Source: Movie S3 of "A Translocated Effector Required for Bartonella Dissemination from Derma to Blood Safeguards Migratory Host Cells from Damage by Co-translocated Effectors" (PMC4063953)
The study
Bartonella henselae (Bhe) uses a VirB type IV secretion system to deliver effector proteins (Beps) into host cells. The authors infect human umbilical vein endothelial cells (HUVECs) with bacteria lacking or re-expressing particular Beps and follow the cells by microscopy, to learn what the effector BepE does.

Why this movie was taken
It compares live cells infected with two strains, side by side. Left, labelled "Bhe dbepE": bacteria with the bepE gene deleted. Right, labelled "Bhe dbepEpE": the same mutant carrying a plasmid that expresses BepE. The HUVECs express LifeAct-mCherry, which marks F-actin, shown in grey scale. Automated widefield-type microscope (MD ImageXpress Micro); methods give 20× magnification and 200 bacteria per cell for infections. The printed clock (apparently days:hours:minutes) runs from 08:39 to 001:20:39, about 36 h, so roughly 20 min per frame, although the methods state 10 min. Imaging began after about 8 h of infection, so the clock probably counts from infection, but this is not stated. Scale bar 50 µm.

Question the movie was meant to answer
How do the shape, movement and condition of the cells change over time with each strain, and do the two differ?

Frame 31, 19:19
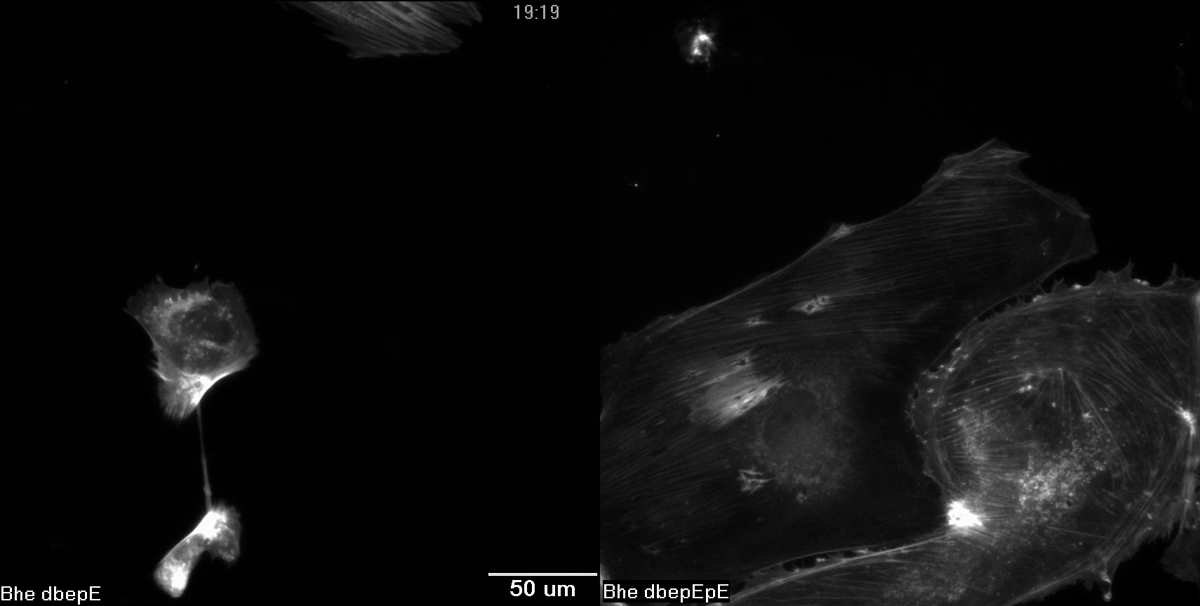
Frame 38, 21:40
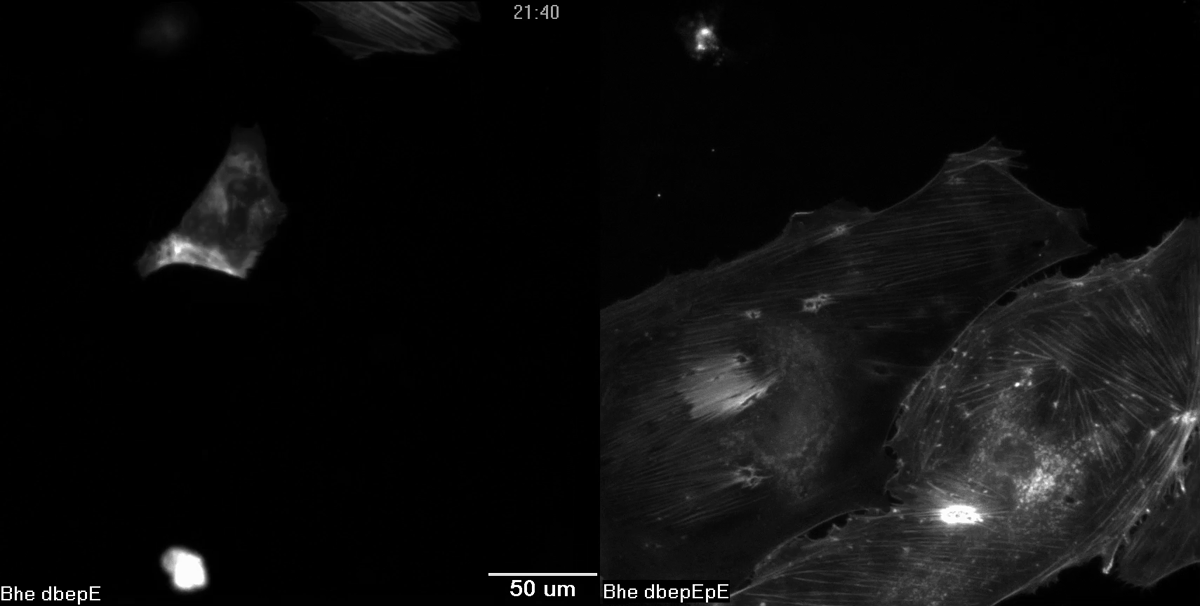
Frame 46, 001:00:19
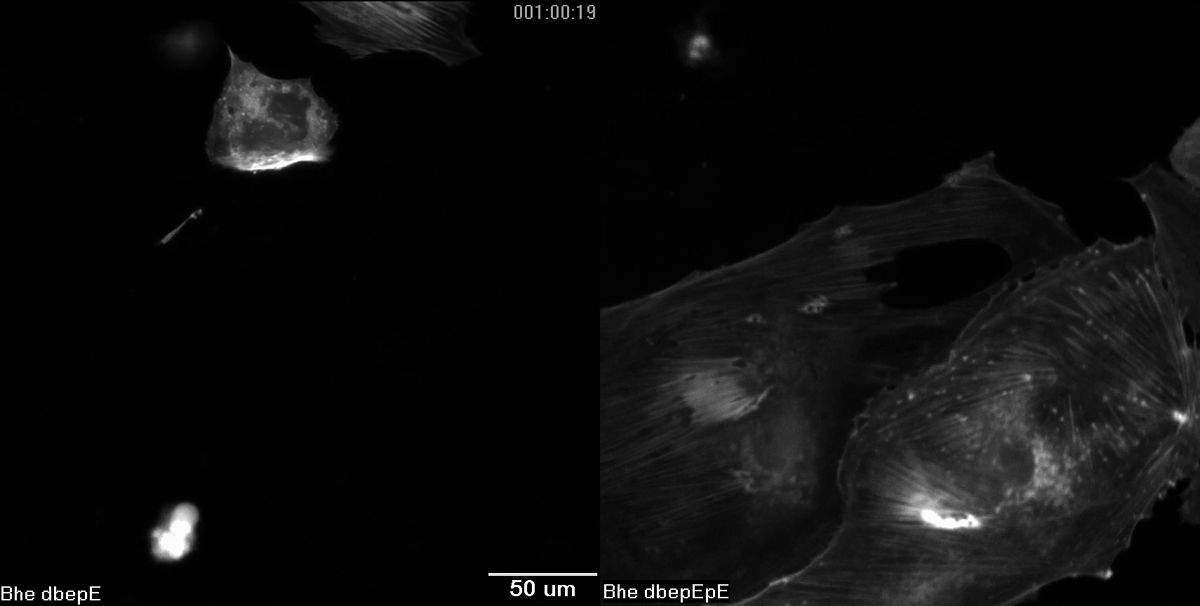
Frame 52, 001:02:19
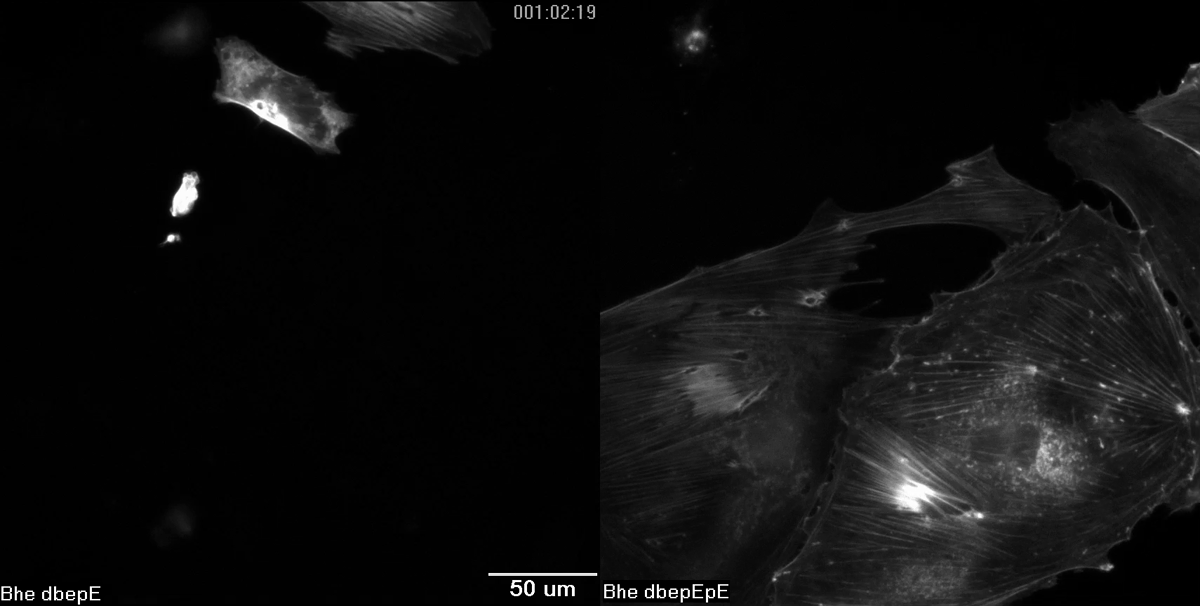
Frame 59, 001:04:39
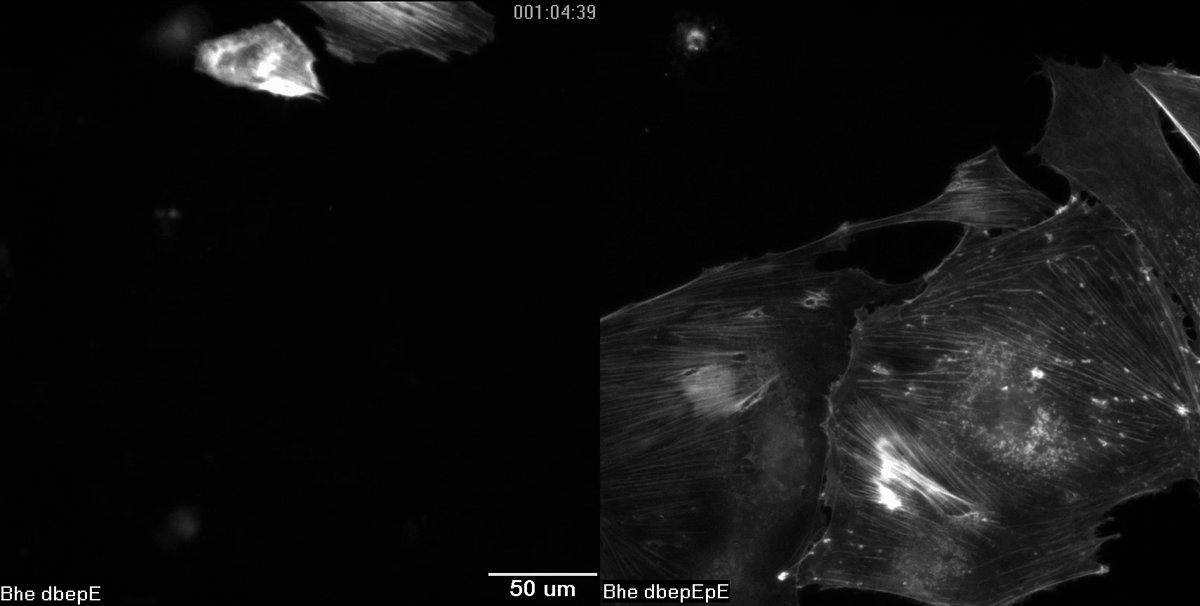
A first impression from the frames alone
A contractile bundle appears to amputate a new protrusion. Seen: the cell pushes an arm of about 40 µm past its rear bundle, the bundle then runs into the arm's base, and the arm thins and parts by 02:19. The lost part began as a protrusion, so late rear release alone does not explain it. Inference: a cell boundary is re-specified from front to rear, and contraction closes across a protrusion that is still adherent. This would be a polarity or RhoA-placement fault and not only slow adhesion turnover.

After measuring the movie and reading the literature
Infected cells can lose newly grown arms
In 2 of 6 breakages followed, blood-vessel cells infected with Bartonella lacking the protein BepE lost an arm they had only just grown, so the pieces lost are not always old tails.

What cannot be tested comes first. These movies carry an actin label only and the frames are 20 minutes apart, so neither adhesion release nor RhoA placement can be judged, and no equally thinned control arm was found.

The observation holds. After the cell lost its last thread, one corner moved outward about 29 um in 80 minutes across a stationary field (frames 46-50). The arm reached 40-50 um, narrowed from about 20 to 13 um, was a thread at frame 51 and free at 52. Its end had nearly stopped while the body withdrew 17 um. This lost piece began as a protrusion, and was not an old rear.

The claim that a contractile boundary closed across the arm is not shown. The strong actin bundle bends into the arm and runs along it, within about 30 degrees of its axis; two weak distal points run crosswise. Thinning is even, not basal. The bundle's brightening coincides with a doubling in the neighbouring cell, with clipping. In favour of contraction, the inner edge swept in 6.5-8 um between frames 49 and 50 while tip and nucleus were nearly still. A tightening arc would do this without misplaced Rho.

Counted over the breakages I followed in the main movie and S1, 2 of 6 clearly removed a new arm, one is unclear and three fit an old or non-advancing tail. They come from one cell per movie, and the search was not exhaustive. In S1 (bepDEF mutant) the arm grew about 23 um and kept advancing up to the break, so there its end was not simply held. An uninfected cell in S2 made similar arms and resolved them unbroken, but its arm never fell below about 25 um.

The source paper writes of failed rear retraction. Figure 1A prints the S1 event without comment on the arm's origin; Figure 2 only counts fragmented cells. The nearest precedent is PMC7265309: dendritic cells lacking Lfc, the mouse GEF-H1, cannot withdraw competing protrusions and rupture. BepC recruits GEF-H1 in HUVECs (PMC7842960), a suggestive but untested link.

The best reading is that a losing protrusion becomes a tail and is torn off. What is left as new is small: some pieces lost by these infected cells are freshly grown arms.

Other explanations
A. Contractile closure across the arm's base by misplaced RhoA (first reader). For: inner edge sweeps in while nucleus and tip are nearly still; an internal line borders the arm's base in frames 47-48; two weak crosswise fibre points. Against: strong fibres run along the arm, narrowing is uniform, brightness rise is field-wide and clipped. Untestable without labels and faster frames. About 17%.
B. Pure late release of an old tail (source wording). Against: the tip advanced before loss in this event and the S1 one. For: it fits 3 of 6 breakages, including main 27-33 and 61-65 and S1 106-112. About 6% for this arm.
C. Two competing fronts rip the cell. For: in S1 the tip advances through separation (375, 382, then 399). Against here: the tip has nearly stopped by frame 50. Overlaps with the best explanation. About 10%.
D. Drift, focus or display artefact. Against: neighbour stationary; the piece remains an object until frame 58. About 2%.

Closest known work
PMC7265309 (opened, nearest): dendritic cells without microtubules or without Lfc (mouse GEF-H1) fail to retract competing protrusions and rupture into motile pieces. Same: side protrusions not withdrawn, cell torn. Differs: cell type, confinement, cause.
PMC4063953 (source, opened): same cells and breakage, read as unreleased rears; Figure 1A shows the repeat.
PMC7842960 (opened): BepC alone causes stress fibres and fragmentation in HUVECs through GEF-H1 and RhoA/ROCK, put down to rear release; passages read do not follow new arms. 
PMC7842913 (abstract only): BepC activates GEF-H1; fragmentation called rear-end retraction failure.
Left as new: only that, in Bartonella-infected endothelial cells, some lost pieces had just grown as protrusions.

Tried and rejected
Bundle brightness as a contraction readout: rejected, field-wide brightening and clipping. Main frames 61-65 as another new arm: rejected, tip x 305, 303, 300 does not advance. The thread as origin of the arm: rejected. Main right panel as matched control: cells much larger and in contact. Wild-type S2 cell: several arms, some trailing debris, too obscured to score. S4 and S6: wrong labels or coarse sampling; in S4 a lobe near the GFP/mCherry-BepC cell seems to separate but was not followed. S1 frames 1-100 were seen only every 10th frame, so the count of six is not exhaustive. Nucleus tracking failed at frames 53-55. Splitting of an anucleate piece at frames 69-72 was not counted.

